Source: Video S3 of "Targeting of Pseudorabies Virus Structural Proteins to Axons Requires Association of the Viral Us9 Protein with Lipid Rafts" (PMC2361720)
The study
The authors ask how Us9, a small viral membrane protein, acts in the sorting of viral structural proteins into axons. They use PC12 cells, a rat pheochromocytoma line that grows neurites and takes on many features of sympathetic neurons when treated with nerve growth factor, as well as primary rat sympathetic neurons.

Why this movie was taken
It is part of a live-imaging test of capsid movement in differentiated PC12 cells infected with virus that has or lacks Us9. This cell was infected with PRV 368, which carries a GFP-tagged capsid and is deleted for Us9. Green is GFP on the capsid protein; capsids appear as puncta. The single panel shows an infected cell body with two neurites. Filming was at about 12 h after infection, on a confocal microscope (63x). Each frame is a 2D projection of about 15 optical sections 0.5 µm apart, with 6.98 s per frame, for about 15 min. The printed clock is elapsed time. Scale bar 25 µm.

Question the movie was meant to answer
Where are the capsid puncta in this cell, and do they move, in which directions and how far, in the cell body and neurites?

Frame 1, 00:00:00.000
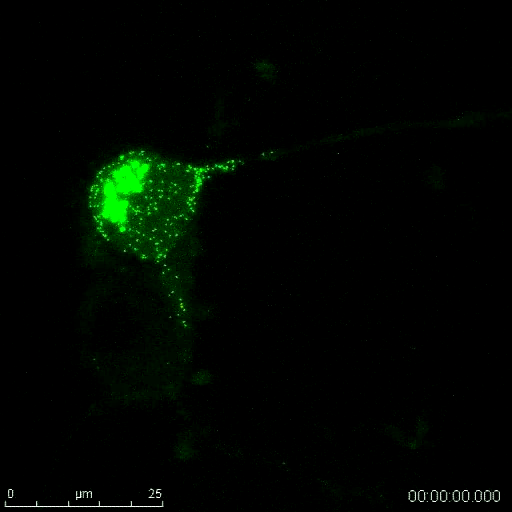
This PC12 cell, differentiated toward a sympathetic-neuron-like state, is about 12 h into PRV infection and has become a capsid factory. Herpesvirus capsids are known to assemble in the nucleus, cross its envelope, acquire tegument and bud into Golgi- or endosome-derived vesicles. Dynein and kinesin motors can carry viral particles along microtubules, and those sorted into an axon travel outward over long distances. Us9 normally supports that sorting. Because this virus lacks it, the movie tests whether capsids still move in the cell body and whether they can enter and travel along neurites.

Replication and cytoplasmic egress are already well advanced. GFP-capsid protein fills large, saturated masses on one side of the soma, probably intranuclear assembly sites, though no nuclear marker confirms this. Roughly 150-200 separate puncta can be told apart in the soma, at its periphery and in the proximal neurites, so capsid production evidently does not need Us9. Puncta crowd the base of the long neurite and thin out within roughly 12 µm; beyond that, its faint shaft is almost empty. The other process, which lies against a weakly fluorescent neighbouring cell, holds a sparse file reaching about 11 µm. Capsids therefore occupy proximal neurites, but one frame cannot show whether they are moving, stalled or returning, nor whether Us9 loss causes the distal scarcity.

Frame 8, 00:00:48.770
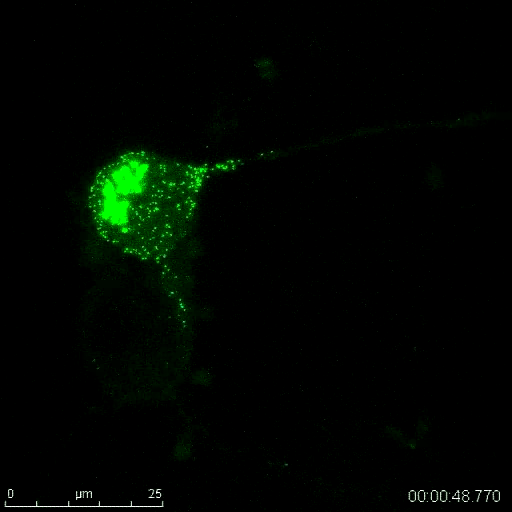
Capsids keep shifting within the soma, while those in the two neurites hold nearly the same positions. Over 49 s the puncta pattern rearranges in the cytoplasm, along the lower margin and beside the base of the long neurite. They are too crowded, and sampled too sparsely, to trace individual paths, so short motor-driven runs and diffusion in a crowded cytoplasm both remain possible.

In the long neurite, the foremost cluster stays about 12 µm out and no punctum visibly advances into the shaft; one faint spot much farther along stays put. The other process keeps its file of capsids at about 11 µm, with only slight jitter. Kinesin-driven axonal cargoes commonly move near 1 µm/s, which would carry a particle tens of micrometres in this time. These neurite capsids are therefore probably paused, tethered or not coupled to productive outward transport. That fits a sorting defect without Us9, but a short quiet interval cannot establish one.

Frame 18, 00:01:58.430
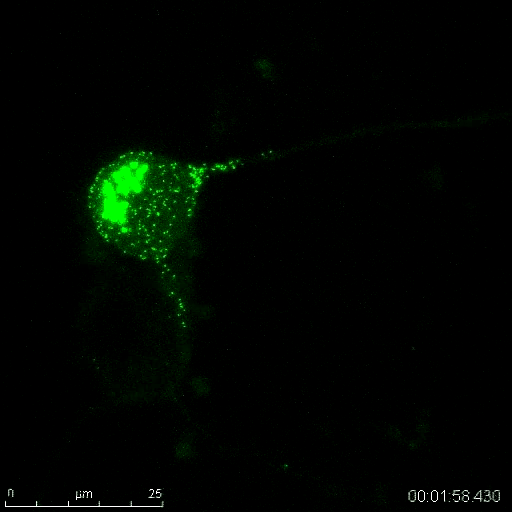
The neurite capsids are held in place rather than merely lacking outward transport. Over a further 70 s the file in the shorter process keeps its order and spacing to within a fraction of a micrometre, and the leading cluster in the long neurite still sits about 12 µm out. A freely diffusing particle of this size would probably wander farther in that time, so these capsids are likely tethered to cytoskeleton or membranes, or packed in a confined space. No capsid is seen passing them outward or returning to the soma.

Within the soma, puncta change their arrangement between closely spaced frames, most clearly in the central cytoplasm and along the lower margin. The cell therefore still moves capsids locally, although individual paths and motor use remain unresolved. The large assembly masses look unchanged.

The faint spot about 42 µm along the long neurite also keeps its place, although it is too weak to see well in every frame. It may be a single capsid parked far out, or a fluorescent granule, but it is not travelling.

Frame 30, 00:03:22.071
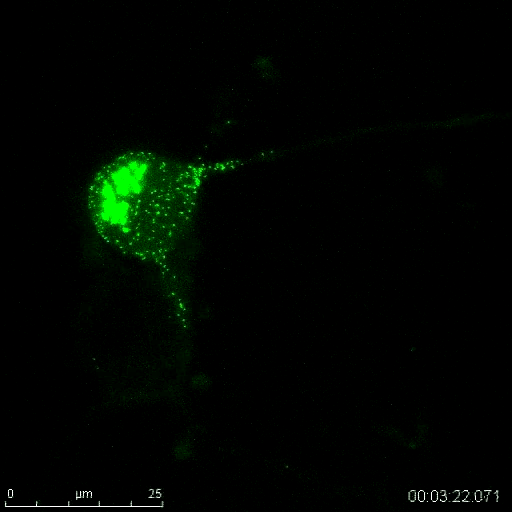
A capsid now leaves the infected cell's edge and travels directionally away from it, but the route is probably a neighbour's neurite rather than this cell's own. The first capsid emerges beside the base of the long neurite at about 2:12 and follows a barely visible third process. It covers roughly 6 µm between 2:26 and 3:08, including about 3 µm within a single 7 s interval, then slows to a creep about 9 µm from the neurite base. A second punctum is leaving the soma edge by 3:22, while a fainter one at the start of the path has stayed put since the movie began.

A companion recording of this same cell follows the route for nearly 60 µm to the soma of an uninfected neighbour, where capsids enter and collect near the nucleus. Movement away from the infected cell would then be retrograde for the neurite's owner, probably driven by dynein toward microtubule minus ends. Directed motion favours a motor, although none is labelled. How capsids cross is not seen; released virions probably fuse where the neighbour's neurite touches this cell.

In the two obvious neurites the capsid files keep their order and reach, with one punctum near the tip of the shorter process slipping back about half a micrometre, which strengthens the case for tethering or confinement. Somatic puncta continue to rearrange.

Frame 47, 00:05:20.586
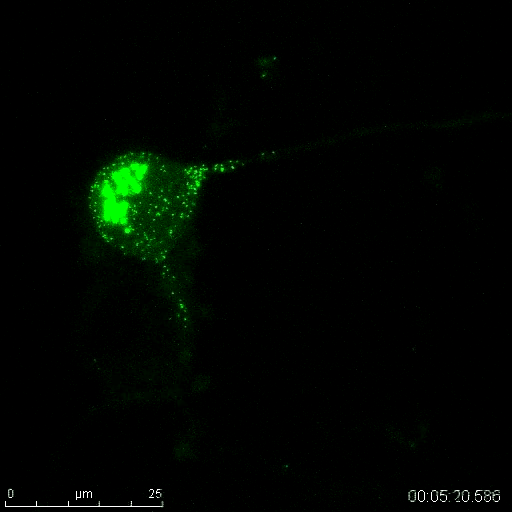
A second capsid overtakes the first on the third process, which shows that the two are carried independently. The first creeps from about 9 to 10 µm and then sits still until about 4:25. The second leaves the soma edge, runs at a nearly constant 0.2-0.3 µm/s, merges with the paused one in a single bright spot at 4:11, and continues ahead of it on the next frame; an exchange of identities cannot be fully excluded, but the paused capsid's position does not change. The first then restarts about 3 µm behind. By 5:20 the leader has passed a faint stationary body on the path, some 21 µm from the long neurite's base, and the other is about 3 µm behind.

Sustained direction argues against diffusion, and overtaking argues against carriage on a moving process or membrane. If this is the uninfected neighbour's neurite, as the companion recording indicates, the run is retrograde and dynein is the likely motor. It then says nothing about the infected cell's own outward sorting: spread of this kind does not need Us9, and Us9-null PRV is known to spread normally in the retrograde direction [PMC9866217].

Capsids in the two obvious neurites still show only local shifts and no net advance, while somatic puncta keep rearranging.

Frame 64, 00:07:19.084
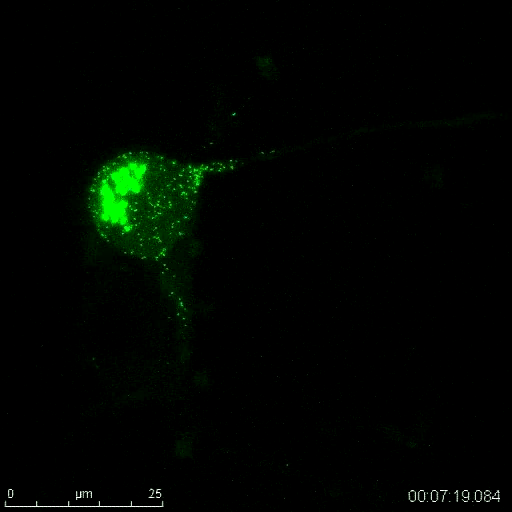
Capsids keep moving from the infected cell along the third process, so this is repeated transfer rather than a one-off. The first pair passes the faint stationary body, which is therefore not the end of the path. The leader covers about 10 µm between 5:20 and 5:55 (roughly 0.3 µm/s), reaching some 31 µm from the long neurite's base. It then pauses while its follower closes from about 5 to 1 µm, and both have left the field by 6:37.

A third capsid emerges from the soma edge at about 5:34, lingers near the start of the path until about 6:16, then advances roughly 6 µm by 7:19. A fourth follows it out at about 6:44 and stops some 4 µm along. Shared path, pauses and unequal speeds favour individual motor-driven transport over bulk movement of the process. Because the companion recording ends this route at an uninfected soma, the motion is probably dynein-driven and retrograde in the neighbour's neurite, not kinesin-driven export by the infected cell.

The two obvious neurites still show no net advance, so long-distance movement remains confined to the third process.

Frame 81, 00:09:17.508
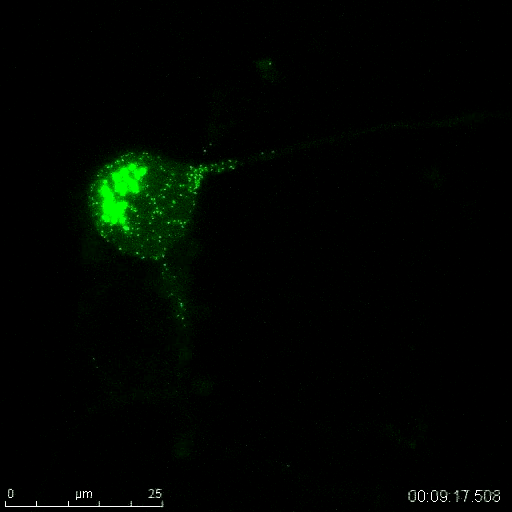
A third capsid works its way along the third process, and its stop-and-go advance is what individual motor-driven transport with frequent pauses would produce. From 7:19 it creeps about 1 µm in 21 s, then gains speed in uneven steps. The fastest is about 3 µm between 8:22 and 8:36 (roughly 0.2 µm/s). It stops by 8:57 at the faint stationary body, some 20 µm from the long neurite's base, after covering about 10 µm, and is still there at 9:17. The first pair went past this point, so the stop is probably a pause, perhaps where microtubules end or membranes crowd the path, rather than a dead end.

A fourth capsid holds its place about 4 µm along throughout, and a fifth leaves the soma edge after 8:57 and comes up behind it, so new capsids enter intermittently. If the process belongs to the uninfected neighbour, each entry probably marks one virion delivered into that neurite and then coupled to dynein, though neither step is visible. In the two obvious neurites the leading capsids still sit about 11-12 µm out, with no net advance, while somatic puncta continue to rearrange.

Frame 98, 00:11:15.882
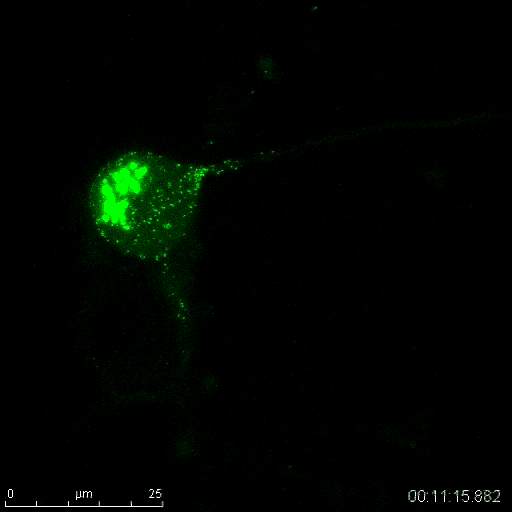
Capsids continue to feed into the third process, and the third capsid's stop at the faint body was indeed only a pause. It is still there at 9:38, then moves on and covers about 11 µm by 11:15, reaching some 32 µm from the long neurite's base at 0.1-0.2 µm/s.

The fourth capsid, which had waited near the start for almost three minutes, and the newly arrived fifth set out almost together around 9:45-9:59 and lie about 1 µm apart at 10:34. One then pulls ahead and reaches the faint body by 11:15, roughly 4 µm in front of the other. That separation means each has its own motors, probably dynein on separate capsids if this is the neighbour's neurite, and argues further against bulk flow. A sixth punctum has emerged and lies near the start by the end.

Five capsids have now taken this route, and none has been seen returning. In the two obvious neurites the leading capsids have still not advanced. The proximal shaft of the long neurite bends during this interval, carrying its capsids with it, so their small shifts there reflect the neurite's shape rather than transport. The contrast is therefore probably between the infected cell's own neurites, where capsids stay parked, and a neighbour's, where they travel.

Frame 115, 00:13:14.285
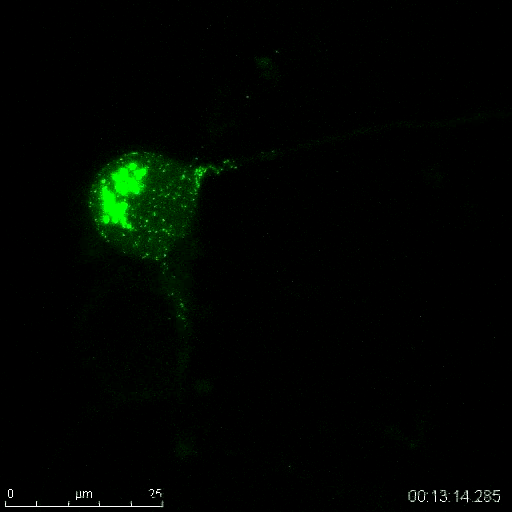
The capsids behave as independent cargoes: those sharing the third process pause and restart at different times, as expected if each rides its own motor set. The third capsid leaves the field by 11:36. The fourth continues past the faint stationary body, covering about 14 µm by 12:53 at roughly 0.15 µm/s overall, and then exits too. The fifth stalls for about 50 s, from 11:23 to 12:12, then crosses that body to about 22 µm from the long neurite's base without a long stop there, so it is not an obligatory halt. The sixth runs about 5 µm in 21 s, slows, holds still for about a minute while others advance, then resumes.

Only the faint spot that has sat near the start of the path all along remains there by 13:14, which fits intermittent loading. None of the six has been seen reversing. Incoming capsids moving toward a cell body are known to keep inner tegument proteins that recruit dynein [PMC6950448], so such one-way travel suits retrograde transport in the neighbour's neurite. In the two obvious neurites capsids still show no sustained advance, while somatic puncta keep rearranging.

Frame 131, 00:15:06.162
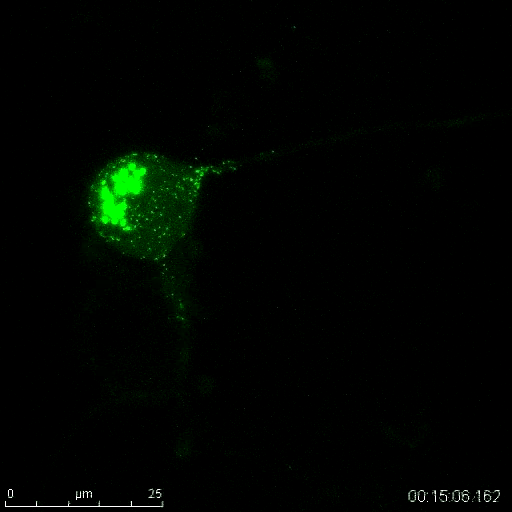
One more capsid completes its passage along the third process and another is well on its way. The fifth gains about 7-8 µm by 13:49, at roughly 0.2 µm/s, and has left the field by 14:10. The sixth slows as it nears the faint stationary body, runs about 4 µm past it by 14:31, almost halts for 14 s, then covers another 4 µm by 15:06. It ends some 27 µm from the long neurite's base. Pausing without reversing fits a cargo whose motors pull one way, probably dynein toward the uninfected neighbour's soma. The faint spot near the start of the process has been there since the beginning and is not a seventh traveller.

In the two obvious neurites capsids shift locally but still do not advance, and somatic puncta keep rearranging. Capsid motility therefore survives Us9 loss, but what travels far is probably virus already handed to another cell. In companion recordings, capsids of virus GS443 run outward along a cell's own neurites, while a second Us9-null cell shows no outward capsid traffic in its neurites. The parked files here fit that contrast and a failure of outward sorting, although this cell alone cannot prove it.

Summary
This PC12 cell, about 12 h into infection with Us9-null PRV, assembles capsids in large masses, probably intranuclear, and has exported well over a hundred to its cytoplasm. Us9 is therefore not needed for capsid production or cytoplasmic egress. Somatic puncta rearranged throughout the 15 min, by short motor-driven runs, diffusion or both. In the two obvious neurites, capsids reached only about 11-12 µm and showed local shifts without sustained advance, suggesting tethering, confinement or failure to engage outward transport.

Long-distance movement occurred only along a very faint third process that meets the soma beside the long neurite's base. From about 2:12, capsids left along it one by one or in pairs. The first two had left the field by 6:37, the third by 11:36, the fourth after 12:53 and the fifth by about 14:10; the sixth was some 27 µm out at 15:06. They paused and restarted independently, one overtaking another, at roughly 0.1-0.3 µm/s, and none visibly reversed. A companion recording of the same cell traces this route to an uninfected neighbour, where capsids enter the soma and gather near the nucleus. The traffic is therefore probably retrograde, dynein-driven transport in the neighbour's neurite after cell-to-cell transfer, not outward transport by the infected cell. Motors, membranes and microtubules were unlabelled.

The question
The movie answers it largely. Location is clear: capsids crowd the soma, its periphery and the first 11-12 µm of both neurites, leaving the long distal shaft almost empty apart from one faint stationary spot (0:00, 1:58, 15:06). Capsids move locally in the soma, but crowding prevents reliable measurement of direction or distance. In the obvious neurites there is no sustained advance or return. Six capsids moved away from the soma along the third process, some beyond 30 µm (6:03, 11:15, 12:53). That movement leads toward another cell's body, so it does not count as anterograde transport in this cell's neurites. Companion recordings show outward runs along neurites with virus GS443 and none in a second Us9-null cell, which supports but does not by itself prove that Us9 loss causes the stationary files.

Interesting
1. The infected cell passes capsids to a neighbour without Us9. Us9-null PRV is known to spread normally in the retrograde direction [PMC9866217], and this traffic looks like that process seen particle by particle. I am confident of the path and destination, less so of the crossing step, probably virion release and fusion at a contact. A membrane dye filling only the neighbour, and a virion envelope label lost at fusion, would test it.

2. These capsids moved far more slowly than the 2.1-2.6 µm/s averages reported for retrograde PRV and herpes simplex capsids in sensory axons [PMC6950448]. Few engaged motors, PC12 neurites or brief fast runs averaged over 7 s frames could explain it. I am fairly sure of the speeds, but not the mechanism. Faster imaging with acute nocodazole or a dynein inhibitor would test it.

3. Capsids in the proximal neurites looked held in place, even while the long neurite's base bent. Somatic puncta dimmed by about a quarter while their number stayed roughly constant, so the fading is probably bleaching rather than loss. Holding could reflect docking on membranes or cytoskeleton. I am moderately sure of the holding. Correlative electron microscopy and photoactivated capsids would help.

